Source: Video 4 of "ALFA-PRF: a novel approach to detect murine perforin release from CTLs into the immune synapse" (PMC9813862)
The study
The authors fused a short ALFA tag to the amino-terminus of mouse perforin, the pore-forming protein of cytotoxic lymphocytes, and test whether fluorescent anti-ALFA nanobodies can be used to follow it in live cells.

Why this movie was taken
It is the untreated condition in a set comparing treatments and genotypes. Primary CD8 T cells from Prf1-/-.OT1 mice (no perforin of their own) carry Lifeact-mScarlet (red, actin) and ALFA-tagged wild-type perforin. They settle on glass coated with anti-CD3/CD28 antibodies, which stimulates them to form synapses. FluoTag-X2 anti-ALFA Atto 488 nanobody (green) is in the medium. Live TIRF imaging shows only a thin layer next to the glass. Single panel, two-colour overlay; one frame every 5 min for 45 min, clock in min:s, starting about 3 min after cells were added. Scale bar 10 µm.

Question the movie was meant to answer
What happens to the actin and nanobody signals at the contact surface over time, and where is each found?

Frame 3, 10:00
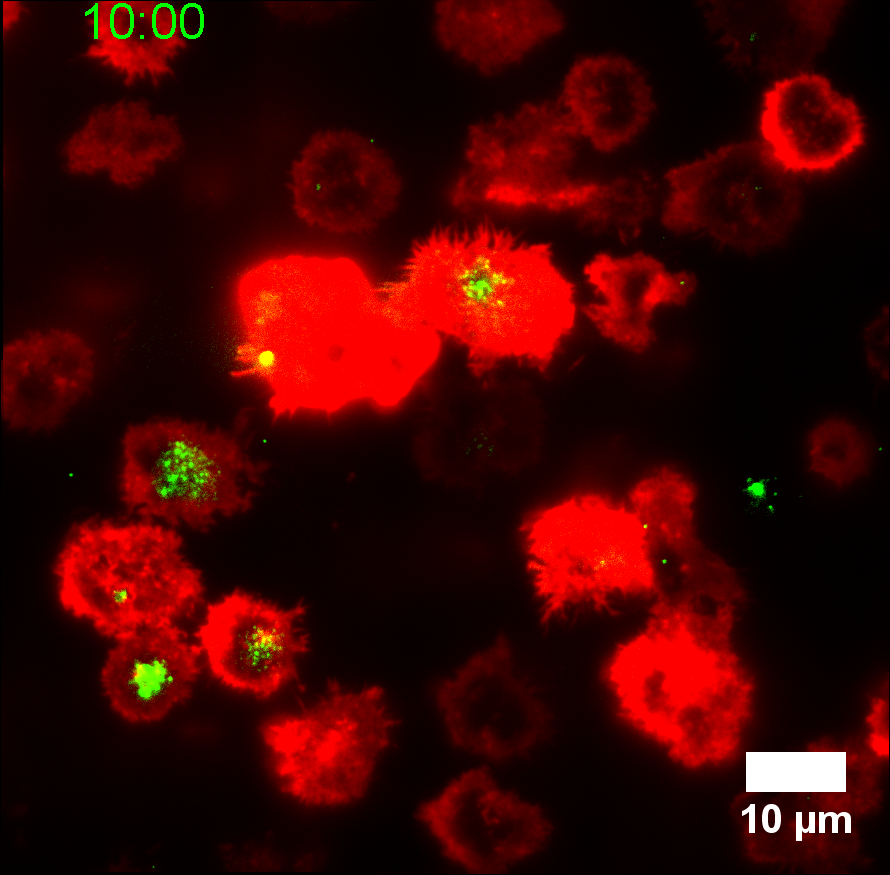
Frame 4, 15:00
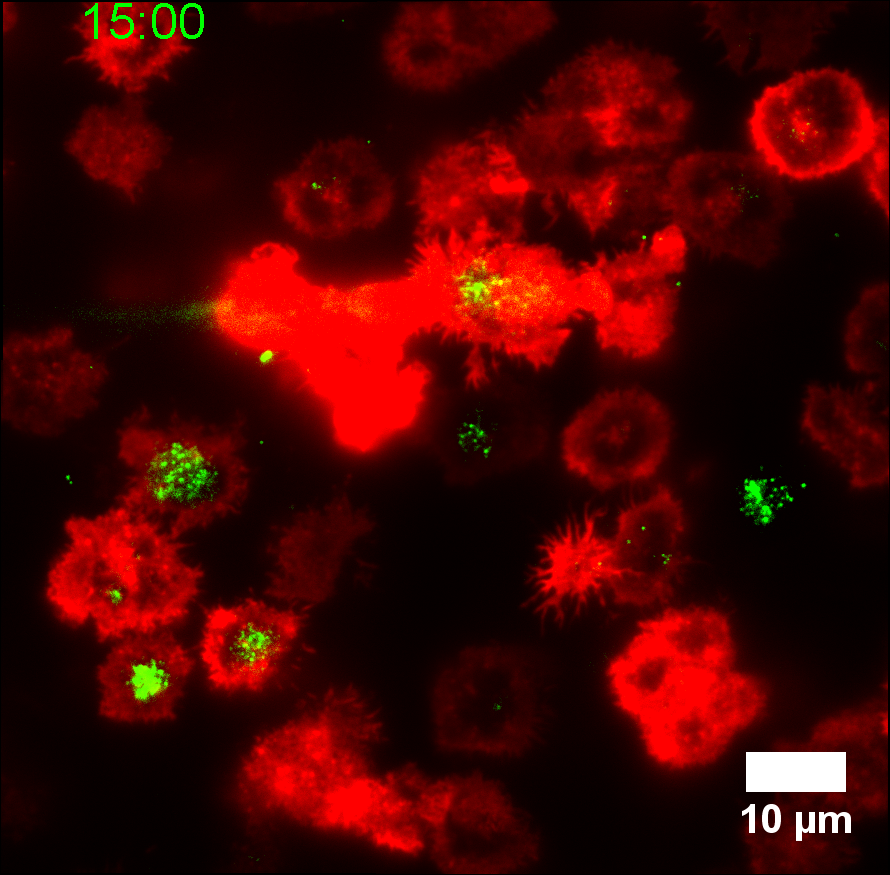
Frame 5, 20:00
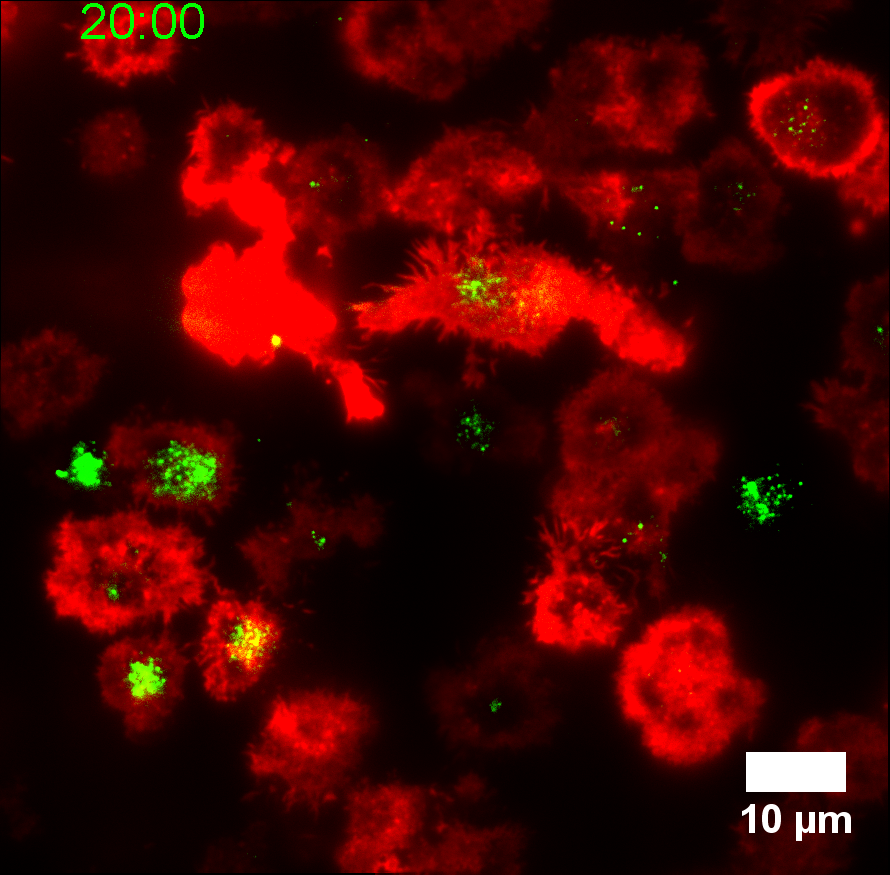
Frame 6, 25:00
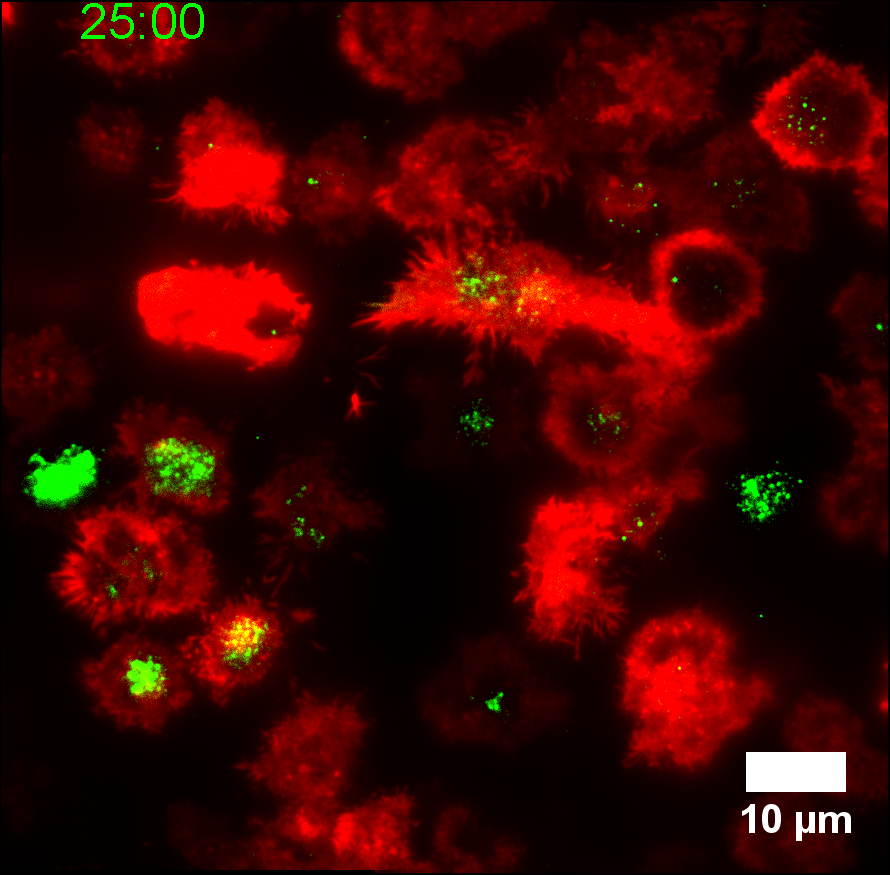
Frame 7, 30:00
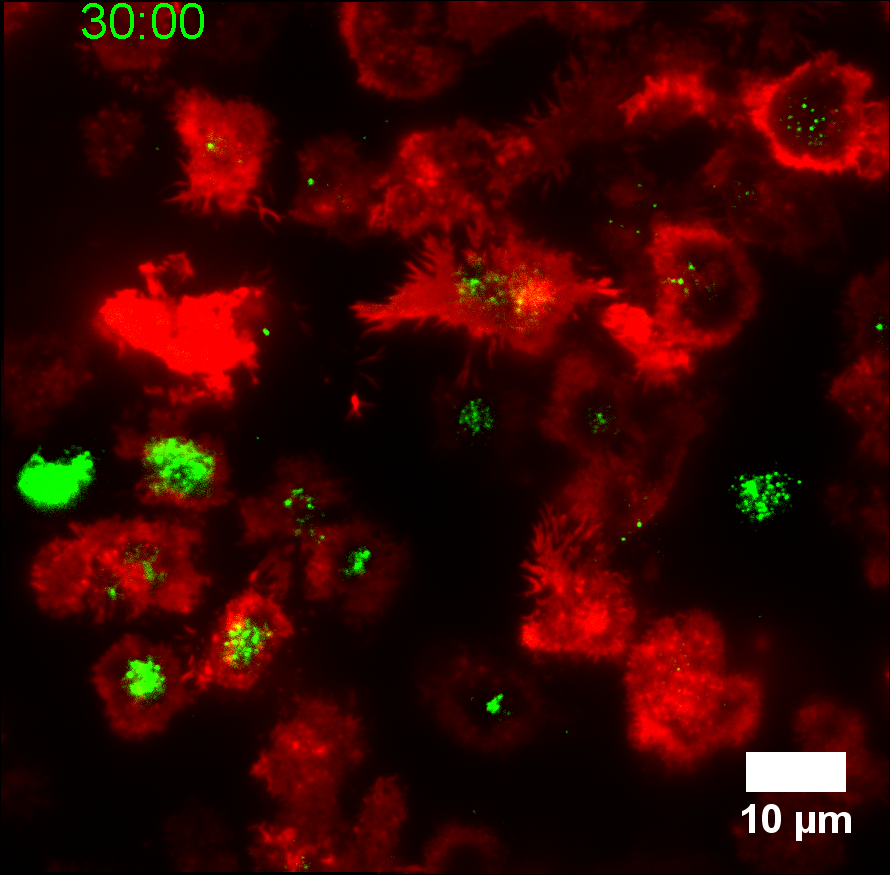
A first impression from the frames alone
Exposed perforin stays as discrete puncta anchored in place while the contact around it shrinks. Frames: the left secretor's nanobody patch keeps its position to within about 1-2 µm from 05:00 to 45:00, and neighbouring patches share some of that shift, so part of it is drift. Its puncta stay separate. Meanwhile the Lifeact footprint falls from well over 10 µm to a dim remnant little larger than the patch. The right patch holds its puncta with no visible cell outline. Knowledge: free perforin should dilute or diffuse along membrane, whereas supramolecular attack particles have been reported from cytotoxic T cells. Inference: perforin is held in particles or undissolved granule matrix, perhaps stuck to the coated glass, so secretory membrane and cell periphery behave independently. Steady replacement by new fusion would look the same at 5 min intervals.

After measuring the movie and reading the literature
Secreted perforin specks stay put for many minutes
In most of the killer-cell contacts measured, specks of released perforin kept their arrangement for up to 25 minutes while the cell's actin rearranged, and in one cell of another movie the specks stayed behind when the cell moved off.

Does perforin exposed at a T-cell contact behave as a fluid film or as lasting deposits? Tests that would settle the cause, wash-off, a membrane dye, particle markers and pulse-chase, are absent from these movies. What follows is about position and lifetime.

In the main movie the left patch seems to wander 1-2 µm, but one dot outside the cells makes the same jumps within about 0.04 µm per axis, and other patches share them to 0.07-0.14 µm. After alignment, 8 of 9 patches keep more puncta over 25 min than displaced controls, and 6 of 9 also beat the best of nine rotated controls. In the left patch 55% of puncta are re-found, in the right 73%, over the whole field 44%, with chance 11-23%. Persistence is therefore common but partial; one sparse patch kept nothing, and the centre cell turns over much of its area. Movie 1 gives 3 of 3 patches; Movie 7 gives 5 or 6 of 9, several only after a small local shift.

The shrinking contact holds in the left cell, not in the second cell measured, and the red channel dims overall.

Replacement by new fusions was checked in the one fast movie. In that single cell the pattern correlates at 0.86 over 450 s, or 0.71 without the largest deposit. Two spots are nearly continuous, but smaller ones flicker, so repeat release remains possible for dim puncta.

Attachment to the glass is less secure. It rests on the shared shift and on one Movie 1 cell whose actin moves away while fading puncta stay. Thin actin processes still surround them, so membrane may remain. Perforin on pinned T-cell membrane is the main rival. The right patch grows with no visible actin and has no visible cell outline in Figure 4B; a Lifeact-low or dying cell could supply it. Controls lack patches but contain single dots.

The paper reports punctate, accumulating signal, and Supplementary Figure 4 even shows the moving cell, but says nothing on persistence or abandonment. The biology is largely published: mouse CTLs leave granzyme-bearing particles on the substrate (PMC8873490) and NK cells leave perforin on slides (PMC7519227). What remains new is a live, perforin-specific record of partial persistence over 25 min: a modest new case of a known kind.

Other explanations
1. Perforin on T-cell membrane pinned to anti-CD3 on the glass: about 0.3. For: most patches remain under a cell. Against: the one Movie 1 cell. A membrane dye or wash-off would decide; neither exists.
2. Replacement by new fusions at the same sites: about 0.1. Movie 3, one cell, overlay removed: pattern correlation 0.86 at 450 s, 0.71 without the largest deposit; the largest spot is on continuously for 585 s and a second 94% of the time. Against my reading: smaller spots are intermittent (on 58%, 41%, 27%, 23% of their span) and several last one frame. Display clipping near threshold could cause that, but for dim puncta repeat release is not excluded.
3. Nanobody aggregates: about 0.03 for patches. Movies 2 and 5 have no patches, but both have dots (up to 108 and 37 px above 60), and the empty-vector figure shows one dot. Single dots, including the drift marker, may be aggregates; that does not harm their use as a marker if stuck.
4. Right patch made by a Lifeact-low live cell or a dying cell: cannot tell. It grows, so some source is present; it is not evidence for deposits without a cell.
5. Contact shrinkage is dimming only: partly. Real in the left cell, absent in the lower-left cell.

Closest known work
Nearest, opened in passages: PMC8873490. Mouse CTLs; multi-core granule fusion yields several puncta that stay on the bilayer as individual entities; granzyme B particles found under and away from cells, read as left by CTLs that migrated; also TIRF on anti-CD3 glass. Same: discrete, lasting cytotoxic deposits from mouse CTLs. Differs: granzyme B, TSP-1 and WGA, short fusion movies and fixed endpoints. Left as new here: perforin itself, outside the cell, followed live for tens of minutes.
PMC7519227 (opened, first part): human NK cells; perforin remains on slides after cell detachment, with TSP-1, as SMAPs; fixed endpoint, so it has the wash-off test that is missing here.
PMC11831147: abstract only. PMC7116847: tried, not in the collection.

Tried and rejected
Real 1-2 µm patch wander: rejected, shared shift. General contact shrinkage: 1 of 2 cells. Aligning by red gave near-zero shifts that disagree with green; not used, reason not established. A faint cell over the right patch: none visible. My first Movie 3 pattern test and the a check version still contained scale-bar edge pixels; a check repeats it without them, and only that is used. Under whole-field alignment Movie 7 fails in 4 of 9 patches; two of those recover with a local shift, two do not, and one that passed then fails. Low-chance rotated controls for pattern correlation reached 0.34. Fiducial dot brightness varies (202-1282).

